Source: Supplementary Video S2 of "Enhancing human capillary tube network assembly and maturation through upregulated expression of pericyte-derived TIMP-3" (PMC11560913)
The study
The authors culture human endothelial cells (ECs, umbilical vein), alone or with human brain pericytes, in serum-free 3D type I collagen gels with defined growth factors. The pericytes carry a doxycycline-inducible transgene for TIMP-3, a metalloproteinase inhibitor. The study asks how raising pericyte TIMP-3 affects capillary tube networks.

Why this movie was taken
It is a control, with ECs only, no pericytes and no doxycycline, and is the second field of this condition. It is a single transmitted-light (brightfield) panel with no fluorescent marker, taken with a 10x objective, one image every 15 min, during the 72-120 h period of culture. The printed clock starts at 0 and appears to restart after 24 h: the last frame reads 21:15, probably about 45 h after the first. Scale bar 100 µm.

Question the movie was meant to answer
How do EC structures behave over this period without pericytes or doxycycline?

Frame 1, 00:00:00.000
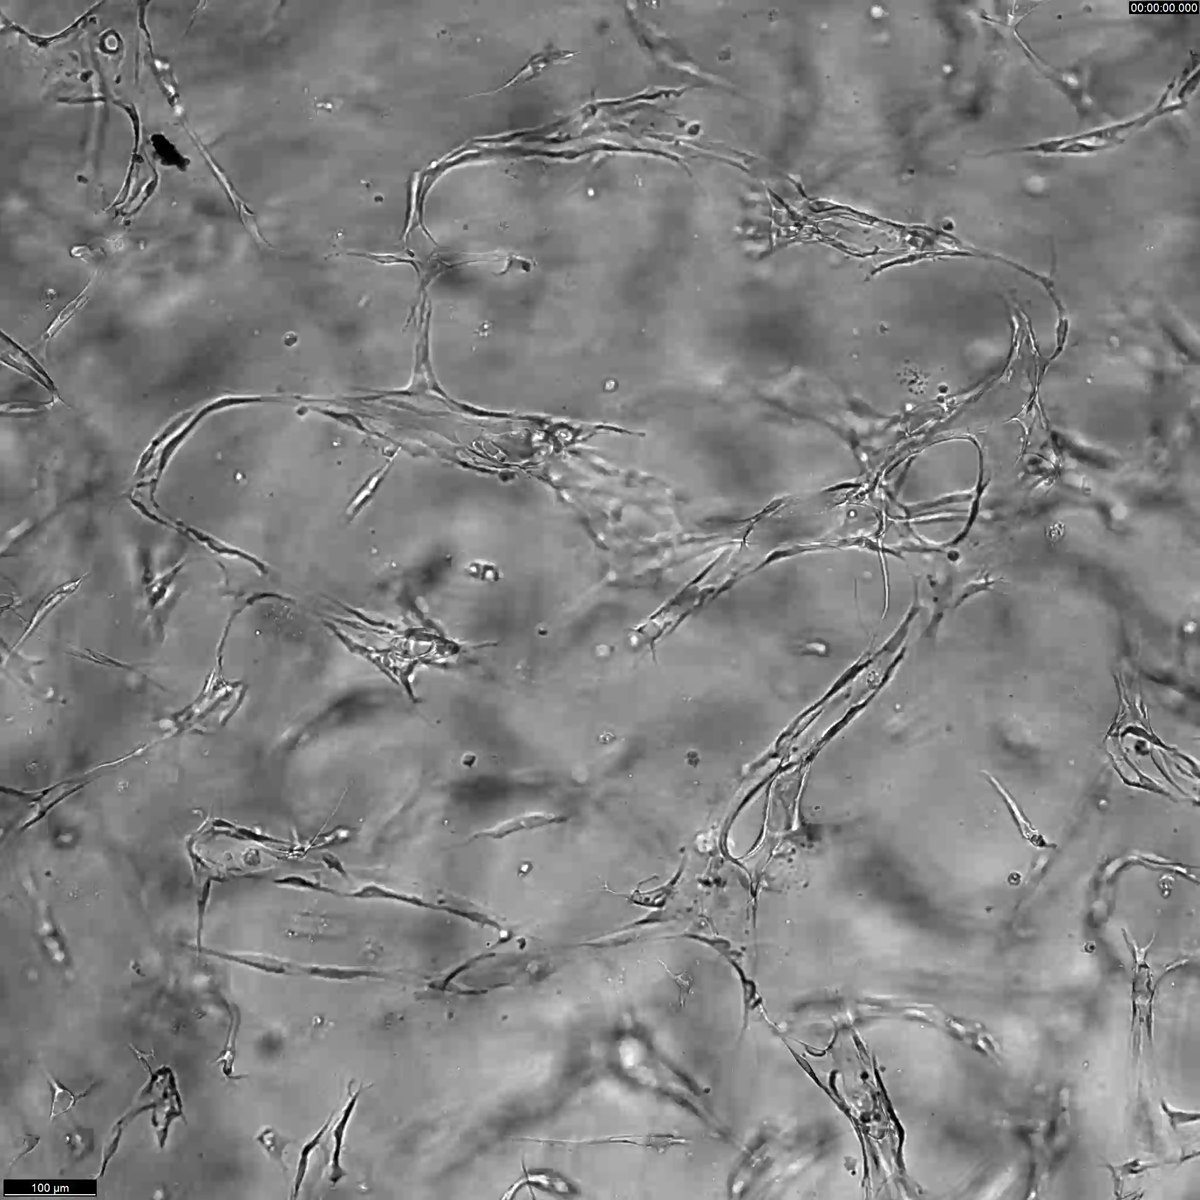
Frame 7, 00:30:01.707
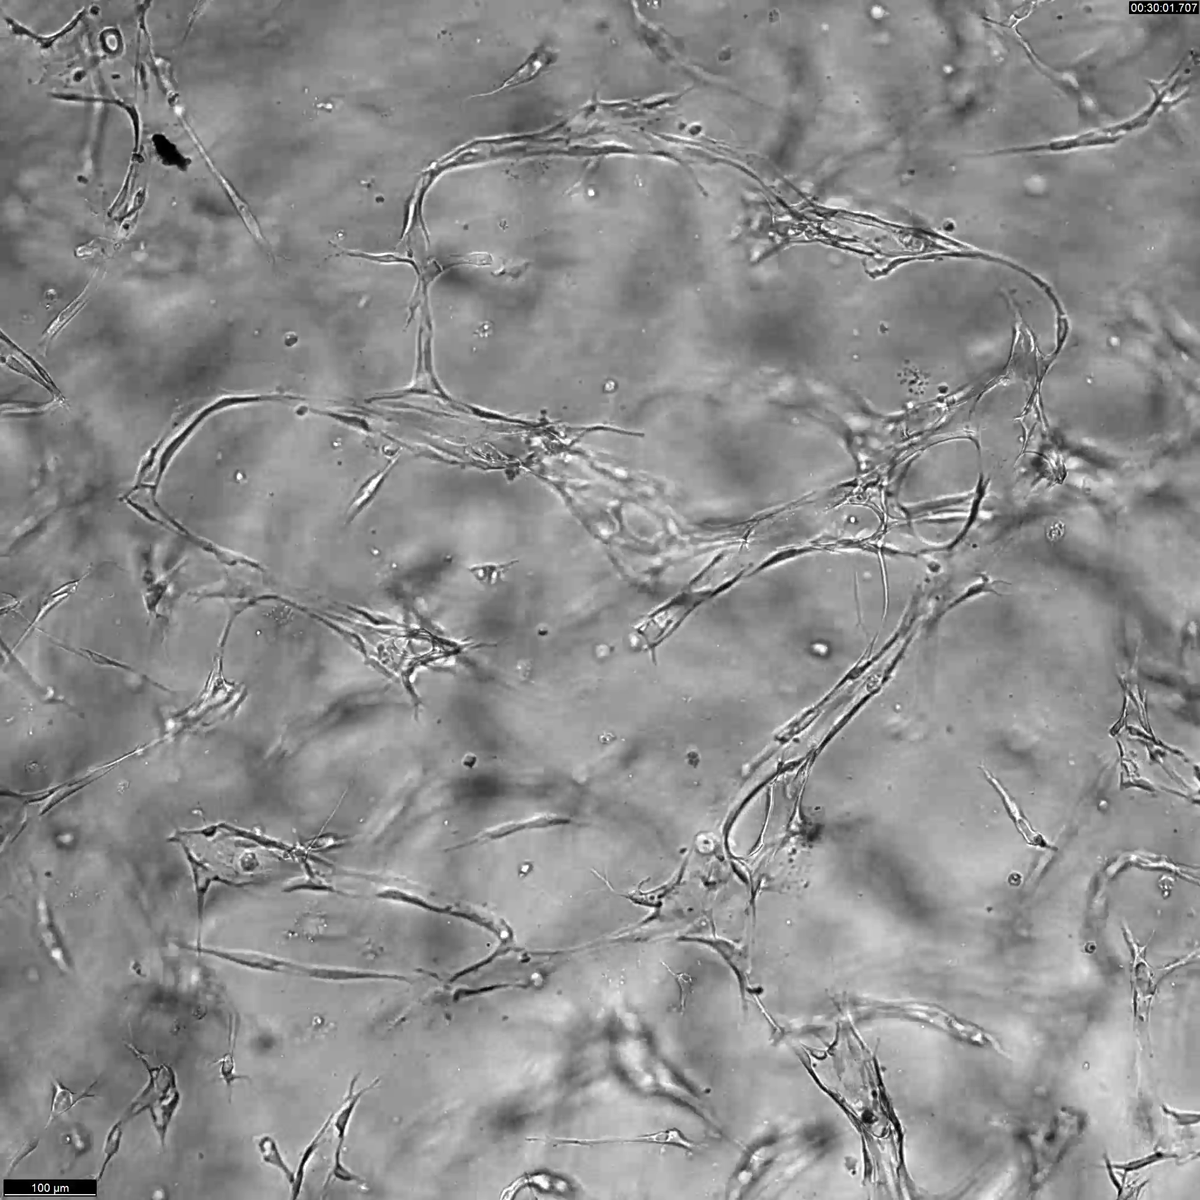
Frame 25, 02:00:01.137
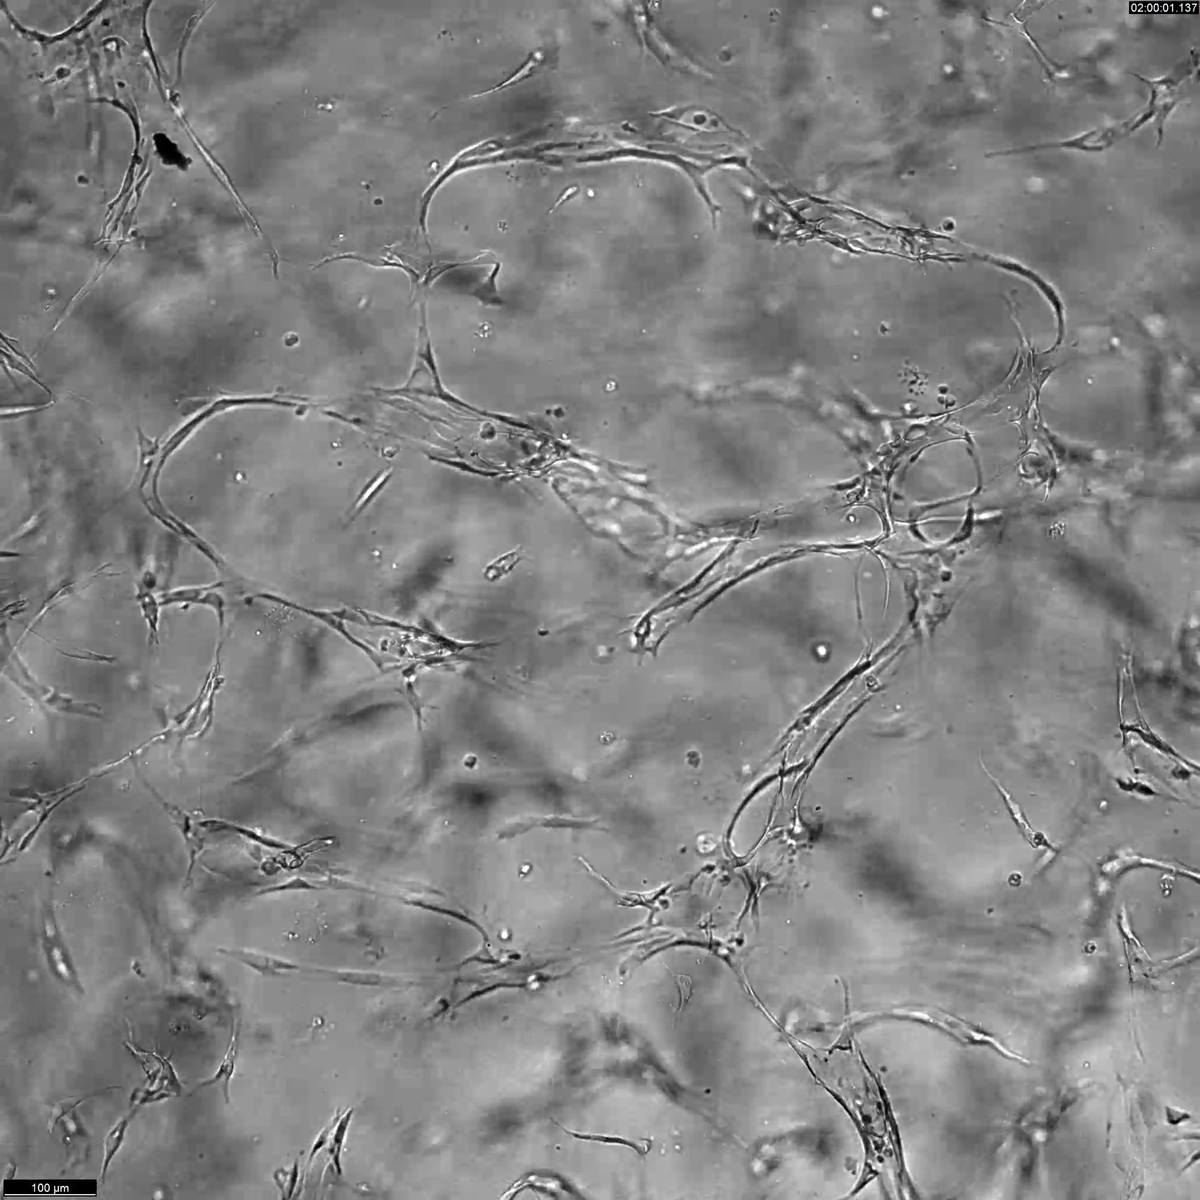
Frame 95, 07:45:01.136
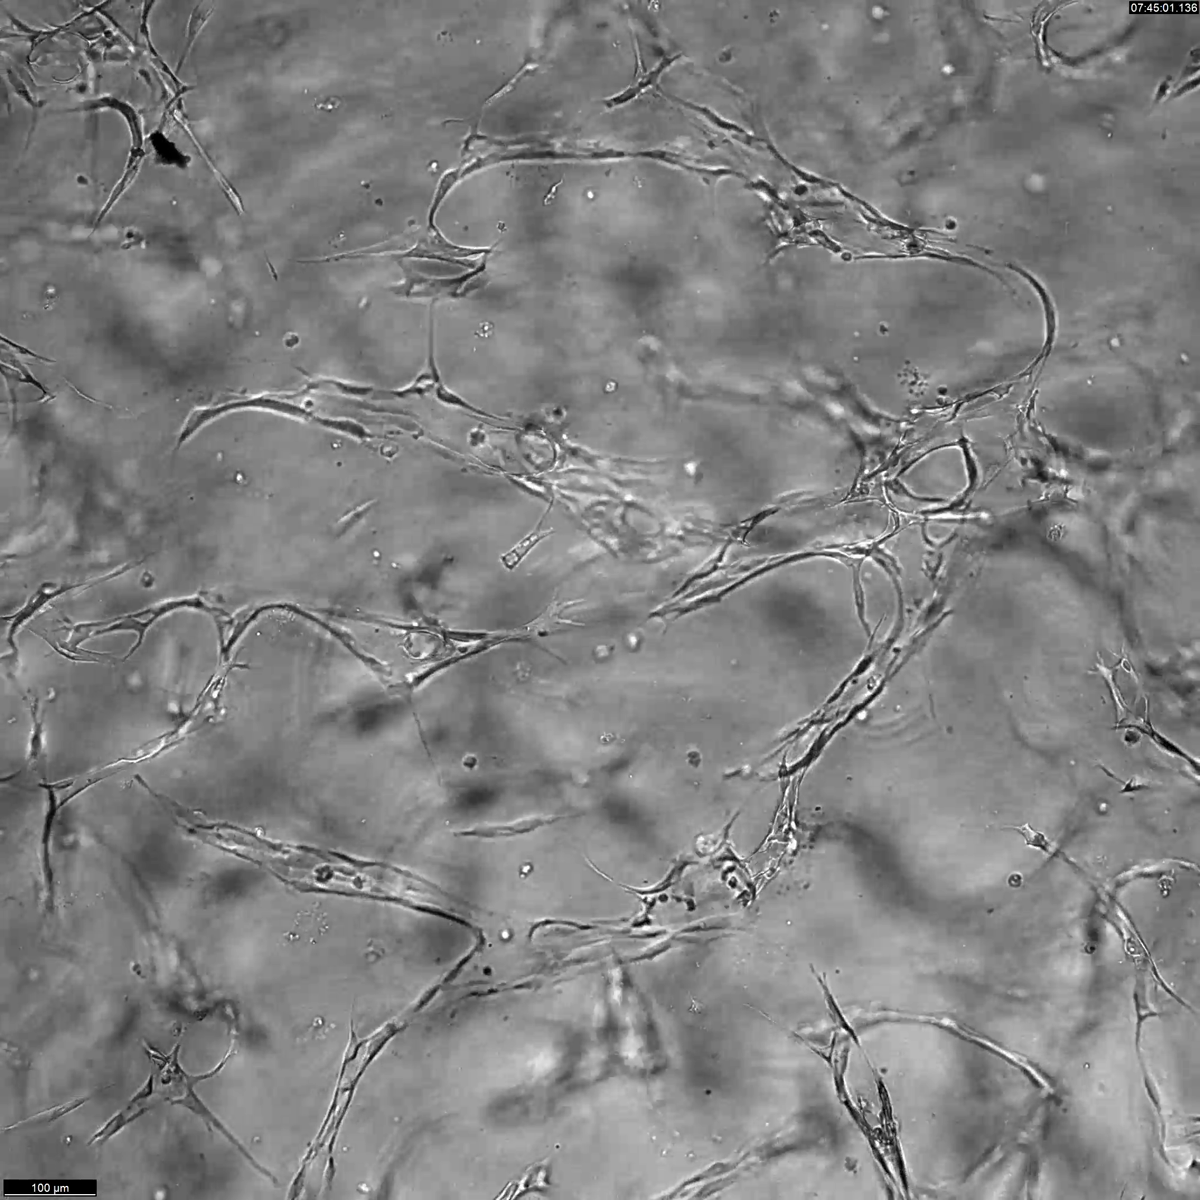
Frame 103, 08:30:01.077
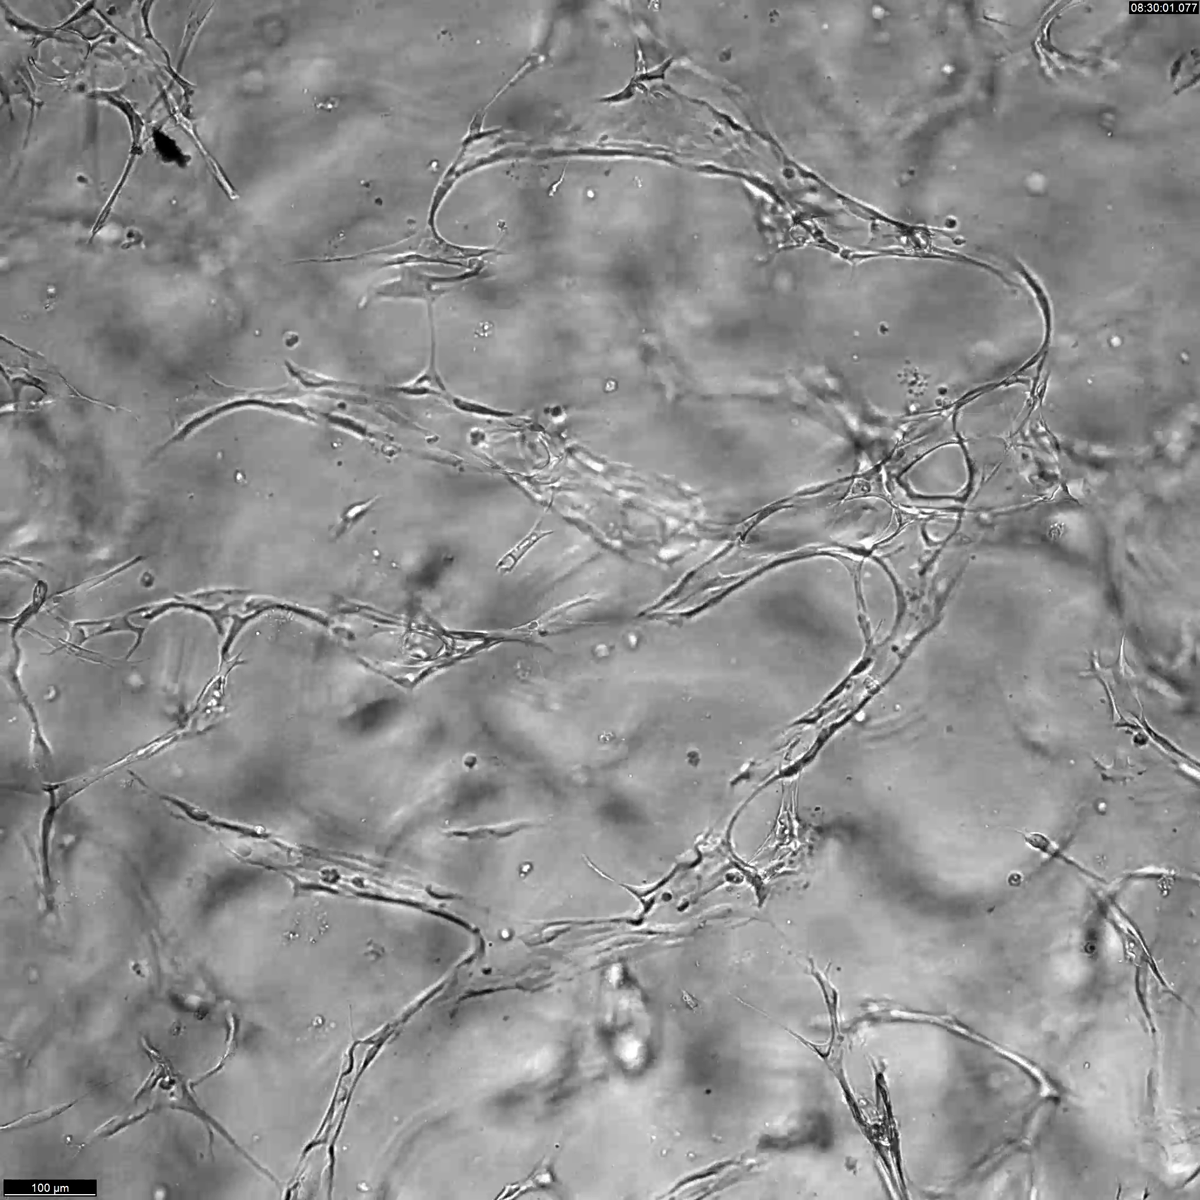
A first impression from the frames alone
Two distant curved walls drift toward their own centres of curvature at similar slow rates, one of them across a rupture. Seen: by eye on the sheets, the right-hand arch's outermost point moves inward by about 60 µm over the movie. The shift looks spread over many hours, and the rebuilt arch resumes close to the same trend rather than at a shortcut. Far away, the smooth elbow wall, present from about frame 47 until roughly frame 480, moves about 50 µm toward its concave side. Both give roughly 1.5 µm/h, while debris nearby stays fixed. Inference: under the fast local turnover there may be a slow curvature-driven motion, with line tension pressing a curved cell bundle through collagen at a rate set by matrix clearance. The earlier notes treated the arch shift as a single ambiguous case and did not report the elbow drift.

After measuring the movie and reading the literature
Curved vessel walls creep steadily into their hollows
In 3 of 3 movies of human vessel cells grown alone in collagen, most sharply visible curved walls crept at just under 1 µm per hour toward the inside of their bend, and in 2 of 2 movies with pericytes making extra TIMP-3 this creep was about six times slower, for reasons not tested.

The cause was not tested: no myosin or protease inhibitor, no beads close to the walls and no depth imaging exist in these movies. What follows is motion that was seen, then inference.

The first reader saw two distant curved walls creep toward the inside of their bends. Both movements are real. Kymographs show slanted wall traces beside vertical lines left by unmoving specks. The arch and the elbow each moved about 70 µm in 45 h (1.56 and 1.75 µm/h), while a speck in the arch row moved 0.07 µm/h. The arch was interrupted near 12 h and resumed close to its former position.

Two walls cannot establish a rule, so I measured motion and curvature along every sharp dark wall. In 3 of 3 endothelial-only movies, 84-89% of curved samples (442, 760 and 701, repeated views of fewer walls) moved toward their concave side, at means of 0.63-0.86 µm/h. About half of the ridge samples failed the match test and are not covered. Forward and backward displacements mirror each other and imposed shifts were recovered. One closed ring lost nearly 90% of its area in 17.5 h.

The proposed curvature-driven motion is partly supported. Most curved walls face gel on their concave side, so widening tubes would give the same direction. Separating the two gave an advance toward gel of 0.30-0.48 µm/h plus 0.29-0.37 µm/h per 10/mm of curvature in 3 of 3 movies. Against a curvature rule, walls whose concave side is the busier one do not follow it (33-41% concave-ward at 3-8/mm, 50-58% above), and speed rises less than in proportion to curvature. Specks 30-60 px ahead stayed still, but those nearer were few and had a mean of 0.42 µm/h in Video3, median 0.07, so pushing of nearby gel stays open.

In 2 of 2 pericyte movies with TIMP-3 induced, the mean was 0.10-0.12 µm/h, about six times less, with 63-65% concave-ward; one movie with uninduced pericytes gave 0.44 µm/h. All wall motion falls in the TIMP-3 movies, and these tubes are thinner, straighter and pericyte-coated, so a protease limit is only one reading.

The source paper reports end-point widths and says endothelial-only tubes widen. I found no wall motion or curvature in the text read or in Figures 2 and 3; Figures 1 and 4-6 and the two supplementary images were not opened. The nearest known result is epithelial gap closure, where crawling plus a curvature-following purse string set edge speed. New is the same kind of behaviour measured in endothelial networks inside collagen. An MT1-MMP blocker and low-dose blebbistatin, with beads near the walls, would decide the cause.

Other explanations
1. Tube widening alone (about 25%). For: the paper says EC-only tubes widen; in EC-only movies the concave side is the quieter one in 77-85% of samples; positive intercepts; walls with the busy side inside the bend do not go concave-ward. Against: the curvature slope remains in 3 of 3, and similar-texture walls move concave-ward. 
2. Stage drift or whole-gel motion (<2%). Against: still specks in the kymographs, median speck velocity under 0.05 µm/h in all 6 movies, ring closing from its sides. 
3. Contracting gel carried with the wall (about 10%). For: not excluded within about 30 µm. Against: specks further ahead are still, although some may lie at another depth. 
4. Focus change of a tilted wall (<5%). Against: many walls, 45 h, direction follows concavity. 
5. Measurement or selection bias (<5%). Against: forward/backward antisymmetry and imposed-shift recovery. Open: about half of ridge samples fail the match test. 
6. TIMP-3 movies are slower because of pericytes, basement membrane or thin straight tubes rather than protease inhibition: cannot be separated here. Pericytes alone (Video5) lower the directed speed but not overall speed (mean |v| 0.82, against 0.74-0.93 EC-only), while TIMP-3 movies have mean |v| 0.30 and 0.23, so TIMP-3 cultures are slower in all wall motion, not only in this creep.

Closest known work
Nearest: PMC4510701 (opened in passages). Epithelial gap edges advance by crawling (always forward) plus a purse-string whose direction follows curvature; edge velocity depends on local curvature. Same two-part form; differs in being epithelial sheets on a 2D surface closing empty gaps. 
PMC9441561 (opened in passages): same laboratory's review; EC-only tubes get wider and shorter, pericytes keep them narrow, and tube formation needs MT1-MMP. It also says that networks can remodel inside existing tunnels without MT1-MMP, which speaks against assuming proteolysis. No wall velocity or curvature in the passages read. 
PMC8669669 (opened in passages): chick membrane capillaries coalesce and tissue islands vanish, under flow; no curvature analysis seen. 
PMC10706262 (abstract only): zebrafish intercapillary meshes and pillars. 
Left as new: the measurement of this behaviour in endothelial networks inside collagen (3 movies) and its weakness in the TIMP-3 co-cultures (2 movies). The search covered open papers by title and abstract only.

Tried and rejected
A speed-proportional-to-curvature law: rejected (exponents 0.29-0.51 in EC-only; in Video8 the exponent is negative, -0.49). Curvature as sole cause of direction: rejected (busy-concave walls). Ring area against time cannot tell constant speed from curvature flow; one ring only. The reader's 'similar rates' as evidence: weak, since the arch slows then recovers, the elbow speeds up, and their curvatures differ (about 17 and 10 per mm). Weak bins: Video5 at 20-50/mm (n=5), and Video8 above 12/mm, have intervals crossing zero. Failed measurements not used: template tracking of debris, trace of the elbow speck, first drift script (no output), a script that stopped with an error.

